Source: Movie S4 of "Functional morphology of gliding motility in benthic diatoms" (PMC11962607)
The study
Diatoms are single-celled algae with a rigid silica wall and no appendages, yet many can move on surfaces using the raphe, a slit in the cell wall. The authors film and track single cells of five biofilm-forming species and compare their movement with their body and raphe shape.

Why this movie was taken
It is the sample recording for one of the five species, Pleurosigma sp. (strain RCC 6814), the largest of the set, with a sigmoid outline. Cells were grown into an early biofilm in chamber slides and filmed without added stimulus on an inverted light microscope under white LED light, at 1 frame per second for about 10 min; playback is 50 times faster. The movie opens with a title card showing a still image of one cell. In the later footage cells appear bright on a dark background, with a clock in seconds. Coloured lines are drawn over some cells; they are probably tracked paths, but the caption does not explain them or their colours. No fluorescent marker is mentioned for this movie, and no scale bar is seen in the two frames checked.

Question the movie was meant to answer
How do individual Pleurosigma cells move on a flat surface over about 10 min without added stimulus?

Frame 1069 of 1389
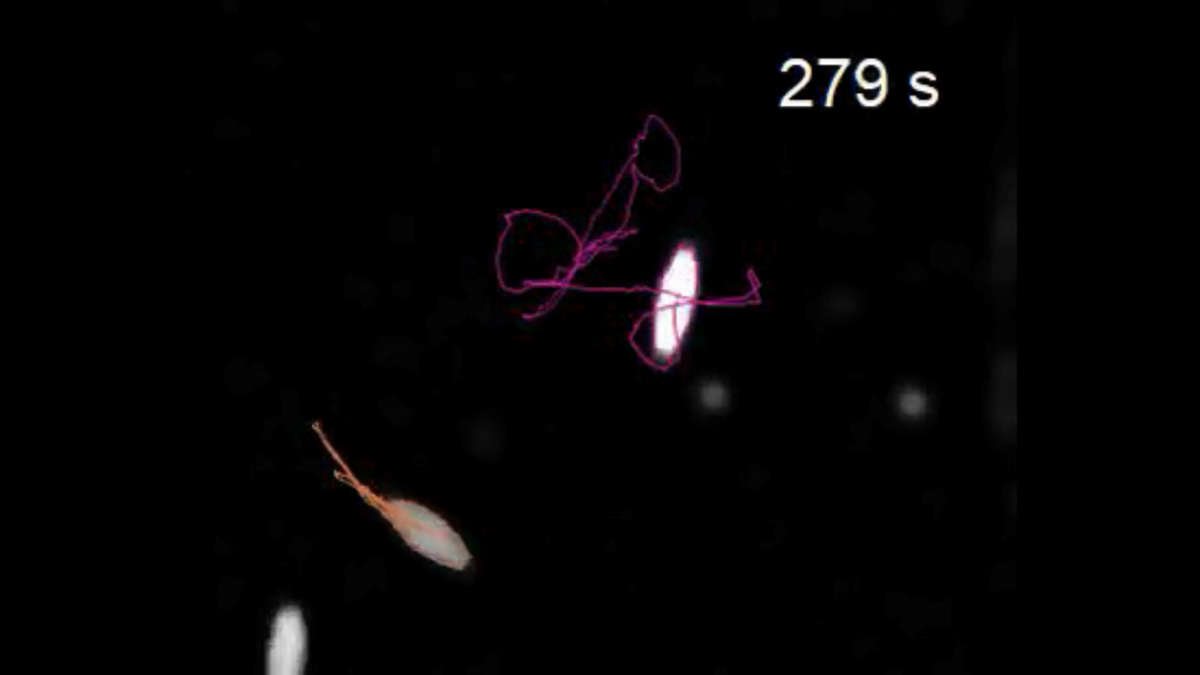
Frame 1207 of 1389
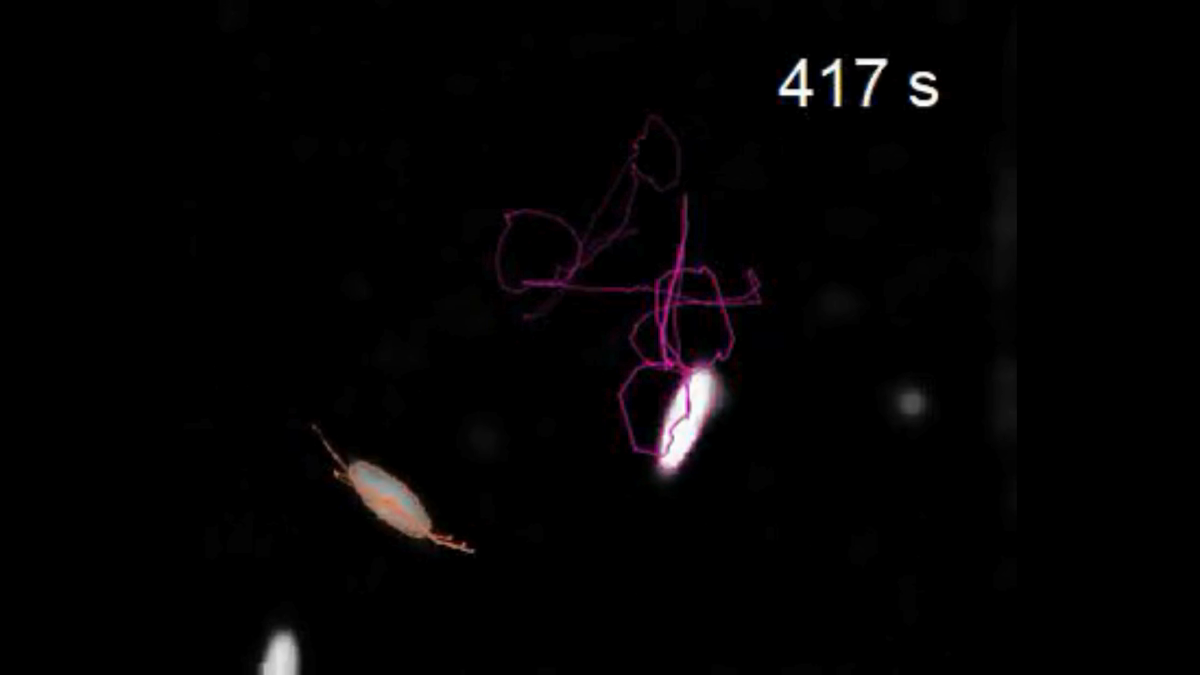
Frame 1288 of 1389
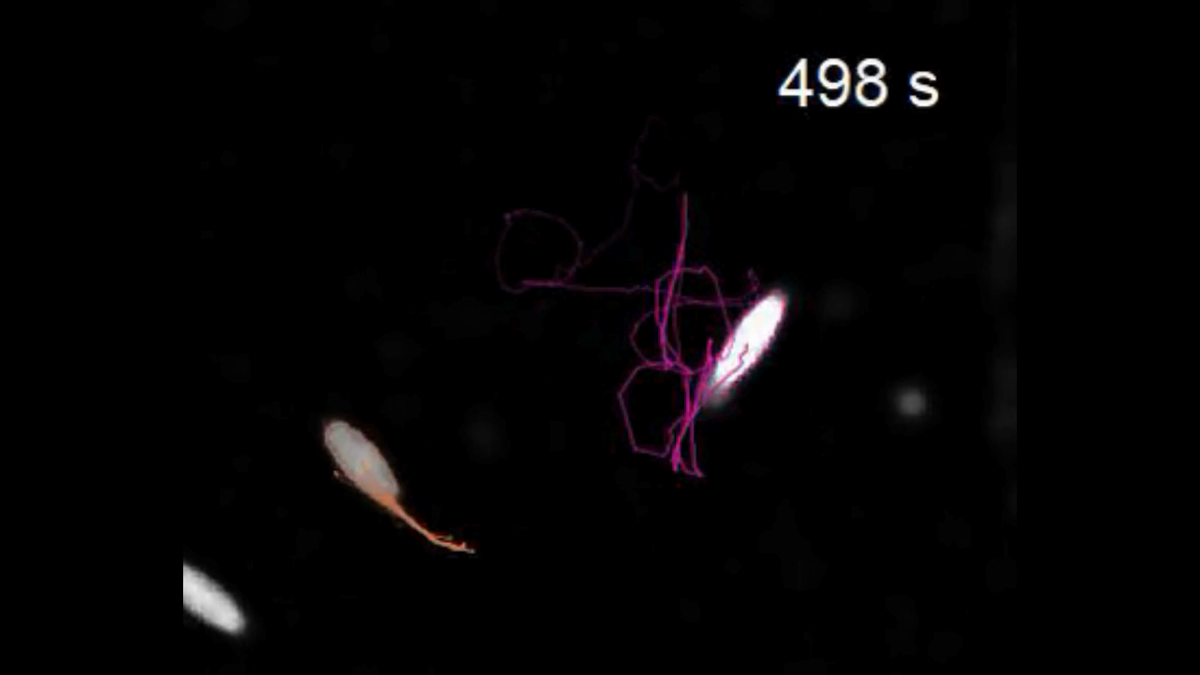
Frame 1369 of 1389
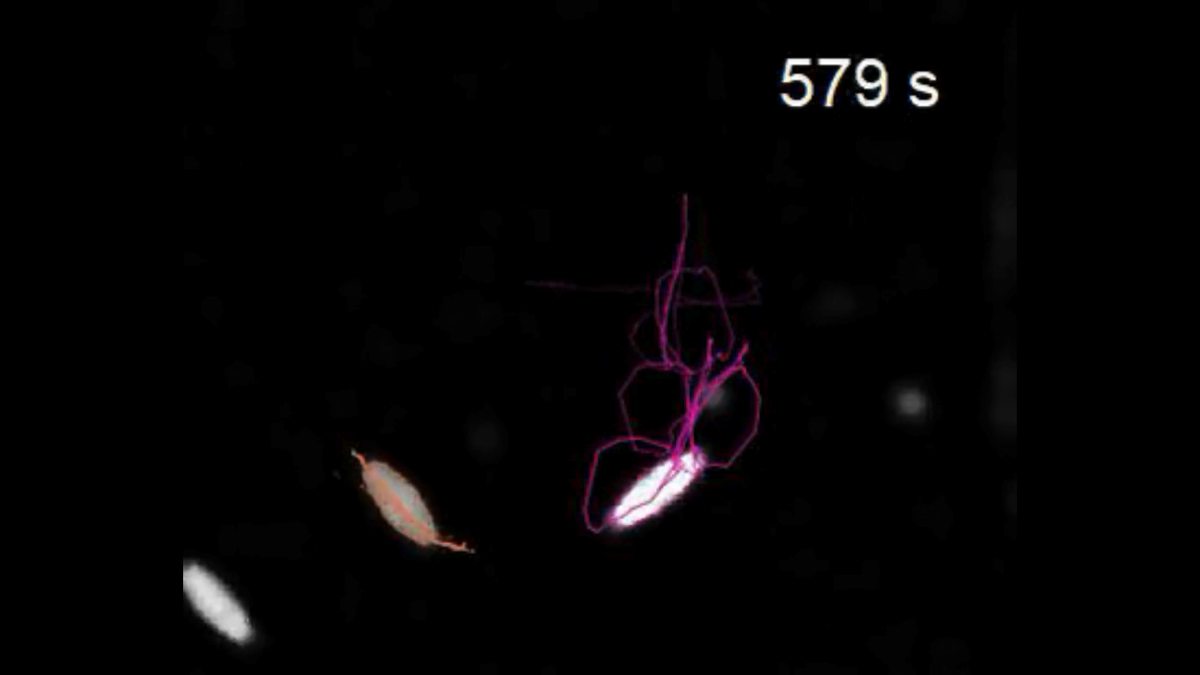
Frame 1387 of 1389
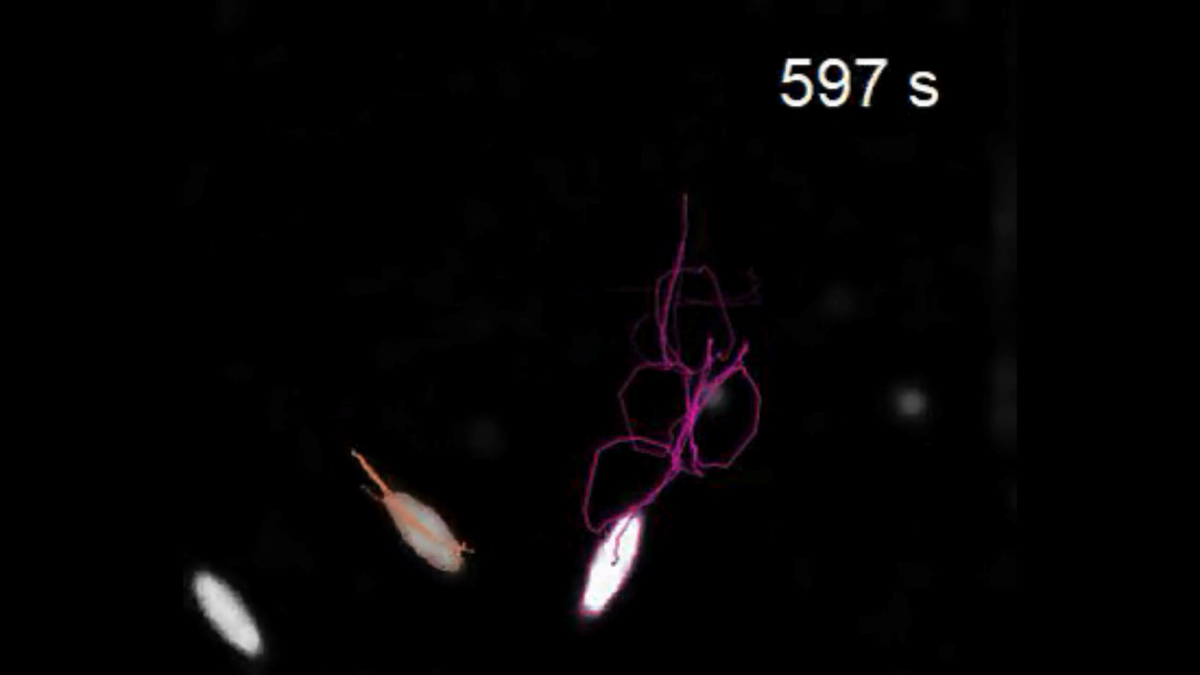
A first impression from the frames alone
Four successive large pivots alternate in sense and side, each turning the cell roughly about-face at the end of a stroke. Seen: the swings at 354–378 s (over 200°, anticlockwise), 399–405 s (about 165°, clockwise), 519–525 s (about 130°, anticlockwise) and 570–579 s (about 175°, clockwise) draw loops on alternating sides of one chain. Each starts with the cell at the far (lower) end of a stroke and carries its centre back up the chain. From the loop geometry, the near-fixed pole is probably the trailing one. If so, each about-turn puts the other pole in the trailing position for the next pivot, so pole identity and turning sense could be locked together. A simple two-fold symmetric sigmoid raphe would predict the same sense for both poles, so opposite senses would point to a functional difference between the two raphe branches or poles. Such a pivot could also replace a motor reversal, since it returns the cell without any need to switch the drive. Four events could alternate by chance, and earlier pivots did not alternate strictly.

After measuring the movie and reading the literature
One diatom's large swings favour one flank
In one Pleurosigma cell, 9 of 9 scored large swings went clockwise about one tip and anticlockwise about the other, so the cell always swung towards the same flank; smaller swings and some neighbours break this rule, and the cause is untested.

Two tests this claim needs cannot be run on this movie: marking one tip, and seeing which part of the raphe touches the glass. What follows is one cell's behaviour plus a partial comparison with its neighbours.

Pleurosigma glides back and forth and sometimes swings round on its trailing tip. The first reader saw four large swings on alternating sides, and proposed that each tip has its own turning sense and that a swing can replace a motor reversal.

The swings are real: +226, -236, +202 and -209 degrees, with the 1 s overlaid path agreeing. In this cell, 9 of 9 scored swings of at least 45 degrees go clockwise about tip A and anticlockwise about tip B, and no event definition I tried produces an exception at that size. Smaller swings do break it, one large swing has no clear fixed tip, and the size threshold came afterwards.

The meaning shifts. Opposite senses about opposite tips mean the free end always sweeps towards the same flank; the tips behave as mirror images, and no difference between them is shown. Nor does the swing clearly replace a reversal: drive flips across the four late pivots with a 5-step window, less cleanly with shorter or longer windows, and the paper gives Pivot to Reverse 0.64.

Among neighbours, forward and backward strokes turn in opposite senses in 171 of 198 pairs. Halamphora gives 2 against 18, so the measure can go the other way. But agreement is 768 of 899 pairs at nearly the same place and 116 of 195 beyond one cell length; the remainder exceeds chance (p = 0.013) yet rests on few cells, with 2 of 9 against. Retracing a curved course is therefore the leading account. It does not explain the zoomed cell's first 430 degrees of one-way turning. Large pivots about different tips are opposite in 2 of 2 neighbour pairs, or 4 of 4 with looser tracking, but one neighbour swings both ways about one tip.

The outline narrows in the middle of all four pivots and in 6 of 7 neighbours with fast swings. Roll is a fair inference, but length also shortens and one neighbour does not narrow.

The source paper reports trailing-end pivots (Fig. 4) and pools both senses (SI Fig. 10). The nearest result, PMC13056149, has one-branch tight turns and conserved curvature orientation on reversal in Craspedostauros. What remains new is small: sense by pole, in one sigmoid cell.

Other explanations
1. Persistent lean or roll to one flank (about 25%). For: 9 of 9 in the zoomed cell; all four late pivots narrow mid-swing; in the wide field 6 of 7 cells narrow in fast frames (median 0.80-0.92 of normal; 23 frames). Against: cell 49 does not narrow (0.99); length also shortens, so pitch is mixed in; far-apart agreement is weak; roll direction cannot be seen.

2. True functional difference between the two raphe branches (about 7%). For: sense follows pole, 9 of 9. Against: mirror-like pattern, both poles serve as the trailing pivot, two smaller swings and cell 52 break the lock, and the aligned outline has no stable pole marker.

3. Chance (about 10%): one cell, post hoc threshold, dependent events.

4. Pivot in place of a motor reversal: not supported. Drive flips after the four late pivots at 5 steps, though less cleanly with other windows; the paper's SI Table 5 gives Pivot to Reverse 0.64.

5. Tracking error in fast steps (under 5%); the 1 s path agrees.

6. External cue: not excluded. 10 of 12 significantly biased wide-field cells share a sign in an image-based labelling; unplanned and not followed up.

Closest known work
PMC13056149 (opened in passages; Craspedostauros australis). Same: cells lift one end and turn tightly on one raphe branch; traction can be lost at the leading or trailing branch; on reversal the orientation of curvature is mostly conserved, likened to a car with a fixed steering wheel or put down to bilateral symmetry of the raphe. It says both were reported before, citing among others Harbich 2021, a book chapter I could not read. Different, and what is left as new: sense scored by pole for large pivots in a cell with a sigmoid raphe, in one cell.

PMC11962607 (source, opened): trailing-end pivots and Pivot to Reverse; no sense by pole found.

PMC11420354 (not opened, abstract opening only): raphid myosins and quasi-instantaneous reversals.

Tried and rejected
- 1 s frames by reopening S4: not in the list; the overlaid 1 s path was used instead.
- Pole marker from aligned averages: interior saturated, difference not stable.
- Strict pole lock as a population rule: rejected by cell 52 and by same-pole pairs at 45 deg (6 of 8 opposite).
- Flank preference independent of place: only weakly supported, 7 of 9 cells, uneven, 2 cells strongly against.
- Pivot as a substitute for reversal: not supported.
- Simple alternation: replaced by sense by pole, since the early swings do not alternate but fit.
- Large pivots in Seminavis and Halamphora: too few.

